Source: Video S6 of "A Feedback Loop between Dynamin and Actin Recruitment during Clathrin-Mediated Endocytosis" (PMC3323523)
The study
The authors use live TIRF microscopy of NIH-3T3 mouse fibroblasts, with buffer switched between pH 7.4 and 5.5 to detect single vesicle scission events, and test how dynamin, actin and N-BAR proteins depend on one another at clathrin-coated structures.

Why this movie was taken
It is one of a series in which a cell is imaged before, during and after local perfusion with latrunculin-B (2.5 µM), a drug that disrupts actin. Left (TfR7): transferrin receptor fused to the pH-sensitive GFP pHluorin, imaged at the high pH; its bright spots mark clathrin-coated structures at the adherent cell surface. Right (GAK): GAK-mCherry, a protein involved in uncoating clathrin-coated vesicles. The typical protocol is DMSO vehicle for about 13 min, latrunculin-B for about 26 min, then DMSO washout for about 13 min; exact switch times for this cell are not stated. The printed clock runs from 00 to 51 min. Scale is not stated.

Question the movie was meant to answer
Do the TfR7 spots and the GAK signal change when latrunculin-B is added and washed out, and if so how?

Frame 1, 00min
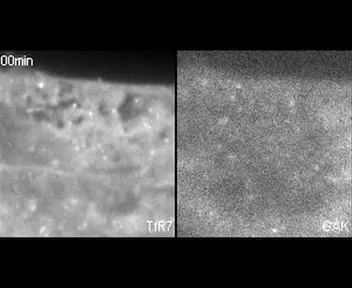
The ventral membrane of this fibroblast takes up transferrin receptor through clathrin-coated structures. The clathrin coat and its adaptors concentrate the receptor, the membrane bends into a pit, and dynamin cuts the neck. From other work, actin and N-BAR proteins gather around scission, and GAK then arrives in a brief burst, recruiting Hsc70 to strip clathrin from the new vesicle. TfR7 fluoresces at neutral pH, so it mainly reports receptor exposed at the surface, while receptor in acidic endosomes is dimmed. Latrunculin-B sequesters actin monomers, so the perfusion will test whether receptor clustering and GAK recruitment need dynamic actin.

By the protocol, the cell should now be in vehicle, with its actin intact. Receptor is spread through the plasma membrane as a continuous haze and concentrated in scattered small spots, probably coated structures, clearest in the margin behind the smooth free edge. Dark patches there are probably membrane lifted from the glass, out of the evanescent field; the faint line across the cell may be a membrane fold or an overlapping edge. GAK is mostly diffuse, probably cytosolic, with only a few weak puncta above the noise. That is what brief, asynchronous recruitment would give, but one frame cannot show their lifetimes.

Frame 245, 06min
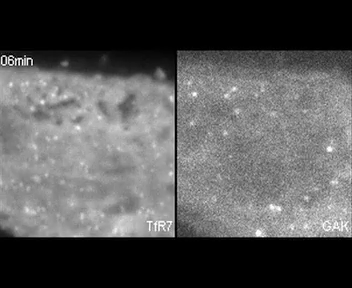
The fibroblast is running clathrin-mediated uptake at a steady baseline. GAK puncta light up at changing places, most of them for less than about 10 s and almost none for a minute, which fits the burst that peaks about 8 s after scission in these cells (PMC3062526). About 40% of bright puncta lie on a TfR7 cluster, several times more than chance, so GAK is mostly marking receptor-loaded coated structures. One group near the side of the view stays lit for several minutes and may be internal membrane. Puncta and clusters both become sharper and more numerous during the first minute, probably as focus settles; after that the GAK number fluctuates without a clear trend. TfR7 spots also rearrange while staying plentiful, so coated structures are probably forming as others finish.

The free edge is active too: small ruffles or lobes appear and vanish within a minute or two, and it has edged outward slightly. Such behaviour normally needs actin assembly, consistent with the expected vehicle period. At the opposite corner, both signals are lost where the cell has retracted or lifted. The dark patches mostly keep their places, fitting stably raised membrane, whereas the faint line fades, fitting a movable fold or overlap.

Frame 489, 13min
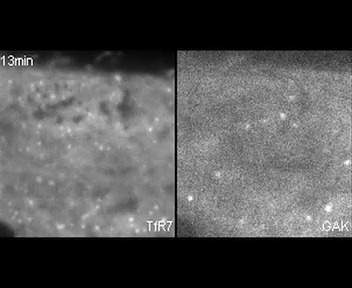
The fibroblast is still running endocytosis at its baseline rate, with no visible sign yet of actin disruption. GAK puncta come and go throughout the interval, almost none of them lasting from one minute to the next, and about as many are lit at 13 min as in most earlier moments. TfR7 spots stay plentiful while their pattern changes, so receptor is still being gathered into coated structures and GAK is still being recruited, probably as vesicles bud. The diffuse TfR7 haze declines gradually by about 14%, which could reflect bleaching as much as loss of surface receptor.

At the free edge, rounded lobes keep forming and disappearing through about 12 min, among them a broad double lobe at 11 min; by 13 min only faint, wispy projections extend beyond it. That is within its usual variation, so it cannot be called a drug effect. The large raised patch in the margin changes outline but persists. By the protocol, latrunculin should arrive about now, making this the reference state.

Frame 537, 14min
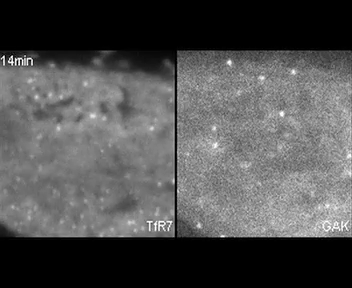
The fibroblast is still recruiting GAK in brief bursts, while many receptor clusters outlast them. Most GAK puncta fade within about 10 s and others light up elsewhere, the pace expected of uncoating after scission. Several TfR7 spots among the raised patches in the margin stay put throughout, and one just behind them brightens and remains. One GAK punctum in the margin goes dark, and another later appears at nearly the same place. That could mean repeated budding from one coated structure, which is known in these cells (PMC3062526), or two neighbouring pits.

GAK recruitment shows no arrest. Puncta become sparse and faint shortly before 14 min, then several are bright again, including a few close to the free edge, so the dip is ordinary fluctuation. TfR7 holds steady until 14 min and then drops by roughly 7% within a few seconds, while diffuse GAK does not fall. That is too abrupt for bleaching and not a general focus change; slight acidification of the surface as the solution starts to change is a possible cause. Fewer clear spots remain in the central area. Rounded lobes have returned beyond the edge. If latrunculin has arrived, its effect is not yet evident.

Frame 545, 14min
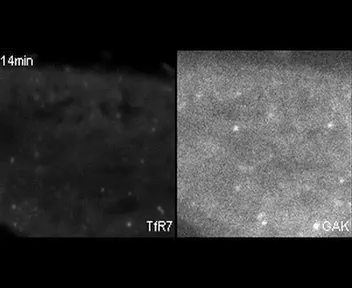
The fibroblast most likely still has its receptor at the surface, but the pHluorin on it has been quenched by acid outside the cell. Within the same clock minute TfR7 dims slightly, then collapses across the membrane haze, most clusters and the lobes beyond the edge alike. GAK puncta stay sharp and keep turning over, which argues against lost focus or detachment. Bulk internalisation or bleaching would hardly act this fast, and latrunculin is not expected to empty the surface within seconds. A brief low-pH exposure, perhaps during the solution change, fits best, although this series should show only high-pH images; a change in illumination or display cannot be excluded.

A few discrete TfR7 spots remain. If acid is the cause, some could be newly sealed vesicles with neutral interiors; one lies close to a GAK punctum, as uncoating after scission would predict, though one pairing could be chance. GAK recruitment shows no arrest.

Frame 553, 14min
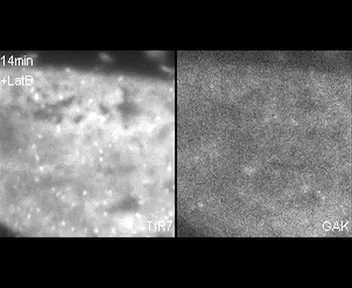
The fibroblast had kept its receptor at the surface, and the acid pulse briefly exposes its newly cut vesicles. With the drug label on and TfR7 still dark, about a dozen receptor spots remain; five lie on the roughly fifteen GAK puncta lit at that moment, where chance would give fewer than one. At two of them the residual receptor spot showed a few seconds before GAK lit. That order is what sealed vesicles with neutral interiors should give, because GAK follows scission (PMC3062526), while many of the brightest earlier clusters stay quenched. Uptake was therefore probably still completing as the solution changed.

TfR7 fluorescence then returns across the haze, the clusters and the lobes beyond the edge, with the raised patches at the same sites. It comes back about 45% brighter than before the dip. Reversible acid quenching explains the return; the overshoot may mean the earlier bath was not fully neutral, though illumination or display could differ. Similar dips, with smaller overshoots, occur at this switch in sister cells.

GAK puncta fall to a few faint ones as TfR7 returns, and diffuse GAK dims a little. Losing dynamic actin could reduce recruitment, but so sudden a drop in one view is as likely to be fluctuation or focus. Receptor clusters remain plentiful, so no actin-dependent defect in clustering is visible yet.

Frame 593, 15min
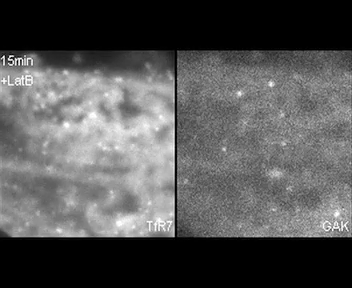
The fibroblast's lower membrane appears to be losing its even contact with the glass, possibly the first sign of latrunculin acting. TfR7 haze falls gradually and unevenly over the minute: dark areas deepen toward one side and in the central region, while a band between them stays brighter, and the small receptor clusters there become fewer and softer. Bleaching would dim the membrane more uniformly. Weakening actin could let membrane lift out of the evanescent field, although a focus shift or continuing spread after the solution change remains possible. Clusters persist in the margin, so receptor gathering has not stopped.

GAK recruitment recovers: sharp puncta appear at changing sites, including two near the free edge by the end. The preceding drop was therefore not a lasting drug arrest. One broader GAK patch behaves differently, persisting and drifting while changing shape. It is probably internal membrane, perhaps trans-Golgi or endosomal, where GAK also works, rather than one uncoating vesicle.

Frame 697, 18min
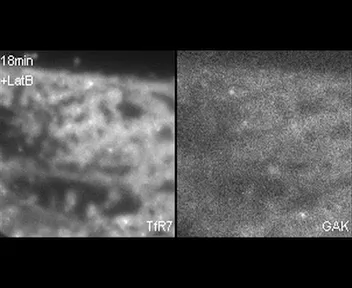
The fibroblast is probably losing actin support for its adhesion and edge. TfR7 haze drops out mainly in two regions, one in the central area and one at the side, which darken fastest over the first two minutes. Their borders sharpen while islands and the margin stay bright. This strengthens the case for membrane lifting from the glass over a general focus change or bleaching. A sister cell under the same protocol loses about 40% of its lifeact signal between 13 and 17 min, so actin loss on this schedule is realistic. Lobes beyond the free edge persist until about 17 min. By 18 min the edge is smooth and has drawn back slightly on one side, as expected if actin-driven protrusion fails.

Receptor clusters become sparse even where membrane stays bright, so coated structures may be fewer or less loaded, although softer focus could hide some. GAK puncta drop from about seven bright ones at a time before the drug to about three from 16 min. Unlike the earlier dips, this low level is sustained, so recruitment is genuinely lower or harder to see. A few sharp puncta still appear and vanish, so it is reduced rather than abolished. Fewer scissions is the likeliest biological cause, but membrane lifting out of the evanescent field would also hide bursts. The broad GAK patch fades and rounds, perhaps as that internal membrane moves away from the glass.

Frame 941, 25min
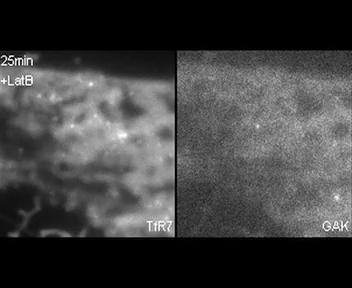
The fibroblast is now retracting at the corner opposite its free edge, probably because latrunculin has weakened the actin cortex and adhesions there. TfR7 haze dims in that corner from about 20 min and is nearly gone by 21 to 23 min. Diffuse GAK fades there too, so cytoplasm has probably withdrawn or lifted out of the evanescent field. A thin strand of membrane is left behind and looks branched by 25 min, resembling the retraction processes of other latrunculin-treated cells. The free edge stays smooth and nearly fixed.

Endocytic structures persist. Receptor clusters become crisp and numerous between 21 and 24 min, then fewer by 25 min, so their earlier sparseness was at least partly focus or fluctuation rather than steady loss. One cluster near the free edge recurs at the same place, perhaps a long-lived coated structure. GAK puncta number from almost none to about five, and one at 24 min coincides with receptor clusters. Recruitment is low on average but continues.

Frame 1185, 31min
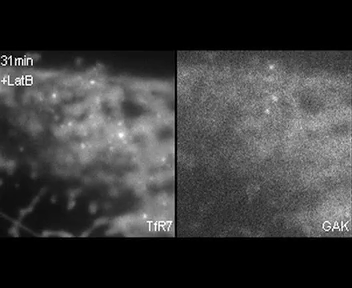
The fibroblast keeps withdrawing from its retracting corner, as expected if latrunculin has weakened cortex and adhesions. The TfR7-bright membrane breaks up into dark gaps fastest between 25 and 27 min, then more slowly, leaving islands and stubs that probably mark remaining attachment sites. The branched strand straightens and lengthens as the cell body recedes, which supports reading it as a retraction fibre. Near the free edge, small irregular protrusions appear at 30 to 31 min; they could be weak blebs or residual ruffling, so edge activity is not wholly abolished.

Endocytic structures continue. Several receptor clusters hold their places for minutes, the brightest throughout. In Swiss 3T3 cells, latrunculin A freezes large coated plaques in place and reduces new pits (PMC2731173). This cluster is long-lived but probably not simply frozen, because GAK flashes at its site in about one fifth of the moments sampled, many times more often than at a random place. Repeated budding there fits best, though transient GAK on growing coats is possible. Elsewhere GAK puncta still turn over, about three bright ones at a time, and about two thirds of bright puncta lie on a receptor cluster. One site near a raised patch lights at 26 and again at 28 min. Latrunculin has therefore not stopped GAK bursts, and presumably not all scission.

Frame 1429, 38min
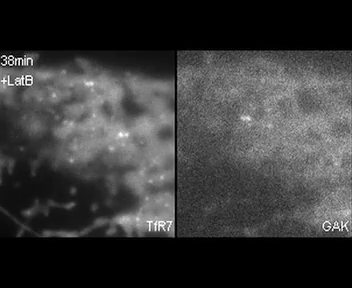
The fibroblast's withdrawal is now slow, and the membrane it left behind is being pulled off its tethers. The arm of the branched retraction fibre thins and shortens by about 35 min, then rebuilds along an arc and reaches a small fragment and a stub by 37 min, while the long straight strand persists. Within the following half minute the stub, which had held its place for many minutes, breaks up and the material drops back as a sideways process, leaving an isolated speck. Probably the bridge put tension on the stub until its attachment failed and the membrane recoiled. Small protrusions beyond the free edge persist and change shape, so some edge activity continues.

Endocytosis remains low but active. The brightest receptor cluster endures throughout, with GAK again flashing at its site in about one fifth of the moments sampled, consistent with repeated budding. GAK puncta change sites, averaging three to four bright ones at a time; a site near 36 min stays lit on and off for more than a minute, consistent with repeated or prolonged recruitment. Similar doublets in both channels at 38 min could reflect image shift, so they are not evidence of cluster splitting. No further decline in GAK recruitment is evident.

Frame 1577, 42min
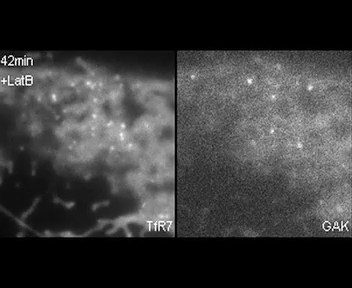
The fibroblast recruits GAK at about the same low rate as before, roughly four bright puncta at a time, swinging between one and seven. The counts near 40 and 42 min, when several lie toward the free edge, are peaks within that fluctuation rather than a recovery from the drug. Because the attached area has shrunk, the rate per attached area is creeping up, which may reflect partial adaptation. Receptor clusters are again numerous.

The brightest receptor cluster fires a concentrated run of uncoating. Soon after the 38 min doublet it is a single large spot, and GAK sits on it in nearly every view from about 38.3 to 39.4 min, far more densely than before. TfR7 contrast there then dips, recovers by 40 min and dips again, and by 42 min the cluster resolves into several spots. A brief loss of focus adds to the first dip. GAK near 40 and 41 min lies on small neighbouring clusters instead. This is probably a group of coated structures budding repeatedly, rather than one stalled pit.

Retraction continues: the sideways process separates from a strand that straightens, probably under tension, leaving adherent membrane fragments. The fibre's root now branches where the cell margin has receded. A finger persists beyond the free edge.

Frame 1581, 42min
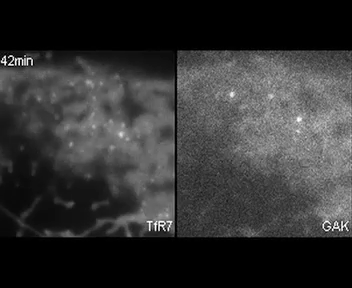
The fibroblast is entering latrunculin washout, since the drug label has gone, but no actin recovery is visible yet. The finger beyond the free edge, the raised patches, the stranded membrane fragments and the branched retraction fibre all keep their places. Respreading would need new actin assembly and adhesion, probably over minutes.

TfR7 dims by about a quarter in one step of a few seconds, in proportion across haze, margin and strands, while GAK is unchanged. Such uniform loss argues against internalisation or lifting. Mild acid quenching is plausible, but the earlier collapse was graded, and two sister cells show no lasting drop at washout, so illumination or display is at least as likely.

GAK recruitment continues at new sites, about four puncta replacing the previous six, which is ordinary turnover. The two brightest each sit on a receptor cluster that has dimmed more than its surroundings, as budding followed by uncoating would predict, though some clusters without GAK fade as much. A weaker punctum lies on the long-lived central cluster, which again stands out as the brightest, consistent with repeated use of that site.

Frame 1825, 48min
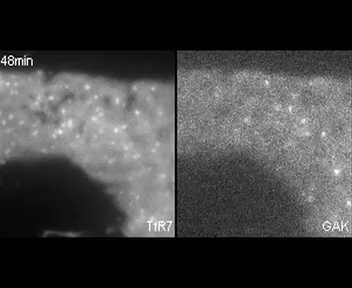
The fibroblast first contracts and then begins to respread after latrunculin washout, probably as actomyosin is rebuilt. From a little after 43 min, about a minute after the label goes, TfR7 haze and diffuse GAK return beneath the lifted side and raised patches shrink, so the lower membrane flattens. At the same time the finger beyond the free edge vanishes, that edge draws back, and the opposite margin recedes as a sharp, lobed front. The attached area is smallest at about 45 min. Both edges then advance: a notch fills by 46 to 47 min and the retracted margin is a smooth, concave edge by 48 min. In a sister cell, lifeact rises at 44 to 46 min, with bright actin and pulled-in margins, before spreading resumes. Most stranded fragments and fibre branches disappear by 44 min, before any margin advances over them, so they probably detached or recoiled.

GAK recruitment rebounds within this contraction. Puncta continue at 43 min, about six bright ones at a time, peak at about eleven from 44 to 46 min, above the predrug level in a smaller area, then settle near eight by 47 to 48 min. Receptor clusters brighten over the same time. Renewed actin may release coated structures held back by the drug, but flatter contact also reveals more spots. A broad GAK patch persists from about 44 to 46 min with little matching TfR7, probably internal membrane rather than budding.

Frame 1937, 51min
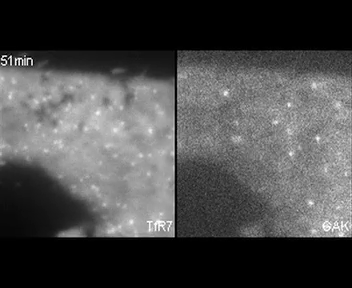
The fibroblast is respreading into the area it lost, as expected if latrunculin has washed out and actin assembly is driving protrusion again. The concave margin first pushes out a small irregular lobe at 49 min, then advances faster from 50 min along its oblique side, while the neighbouring stretch barely moves. At the base of the gap, the former thin strand gives way to a broader lobe with diffuse GAK as well as TfR7, so it is cytoplasm-filled cell, not just stranded membrane. Wispy ruffles reappear beyond the free edge by 51 min, like those before the drug.

Endocytic structures form in the new territory: receptor clusters appear just behind the advancing margin from 50 min, and a few GAK puncta light nearby at 51 min, suggesting local budding there. GAK puncta swing from two or three at 49 min to around ten, several of them bright, at 50 min, then fewer, then about eight or more. Recruitment is thus at least near baseline and still bursty. The persistent raised patches argue against contact alone explaining this recovery, although better focus may contribute.

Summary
Clathrin-coated structures in this fibroblast gather transferrin receptor at the lower membrane. In other work, dynamin cuts the neck, actin assists, and GAK arrives at scission to help strip clathrin, peaking about 8 s later (PMC3062526). From 0 to 14 min, before the drug label, receptor clusters were plentiful, about seven bright GAK puncta were lit at a time, most for under 10 s, and the free edge ruffled. At 14 min surface TfR7 vanished and returned within one clock minute, probably acid quenching; five GAK puncta then lay on surviving receptor spots, probably freshly sealed vesicles. Under latrunculin, membrane probably lifted from the glass by 18 min, protrusion weakened and GAK puncta fell to about three. One corner retracted from about 20 min, leaving fibres and fragments, as expected if cortex and adhesions failed. GAK stayed low, near three to four, until washout at 42 min. Membrane contact improved from just after 43 min while the cell contracted, and GAK rebounded to about eleven at 44 to 46 min. After about 45 min the cell respread. By 51 min receptor clusters and GAK puncta were abundant, including near the regained margin.

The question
Mostly answered for this cell. Both signals changed, but neither was abolished. Receptor clusters became sparse or soft by 18 min, recovered partly during the drug, and became brighter after washout. Bright GAK puncta averaged about seven per view before the drug, two to four from 16 to 41 min, about eleven at 44 to 46 min and eight to nine from 48 to 51 min. The fall is longer and deeper than any earlier fluctuation, and the recovery begins about a minute after the label goes. GAK kept lighting on receptor clusters: about 40% of bright puncta did so before the drug and 50 to 66% during it, against about 10% by chance. Dynamic actin therefore probably supports the rate of GAK recruitment without being strictly required. Lifting, retraction, focus and bleaching also affect the counts, the vanished TfR7 signal and its later step at 42 min distort brightness comparisons, and one cell cannot establish the point.

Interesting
First, one receptor cluster endured from about 22 min to the end of the drug period, and GAK flashed at its site in about a fifth of the views from 25 to 38 min and in nearly every view at 38.3 to 39.4 min, before it resolved into several spots. In Swiss 3T3 cells latrunculin A instead leaves large coated plaques frozen (PMC2731173). It could be a group of coated structures budding repeatedly despite actin disruption. Moderate confidence; imaging clathrin, GAK and pH-resolved scission every few seconds would test it.

Second, after washout GAK overshot its predrug level at 44 to 46 min, while the attached area was smallest. Structures stalled by the drug may have been released together as actin returned, or contraction and flatter contact may have concentrated the visible puncta. Moderate confidence in the overshoot, low in its cause; an F-actin reporter with scission counts per attached area would help.

Third, receptor clusters appeared just behind the respreading margin at 50 to 51 min, with a few GAK puncta nearby. Endocytosis may restart quickly in new adherent membrane, recycling receptor or adhesion proteins. Fairly confident for the clusters, less for budding; marking clathrin and integrin during washout, with scission assays, would test it.

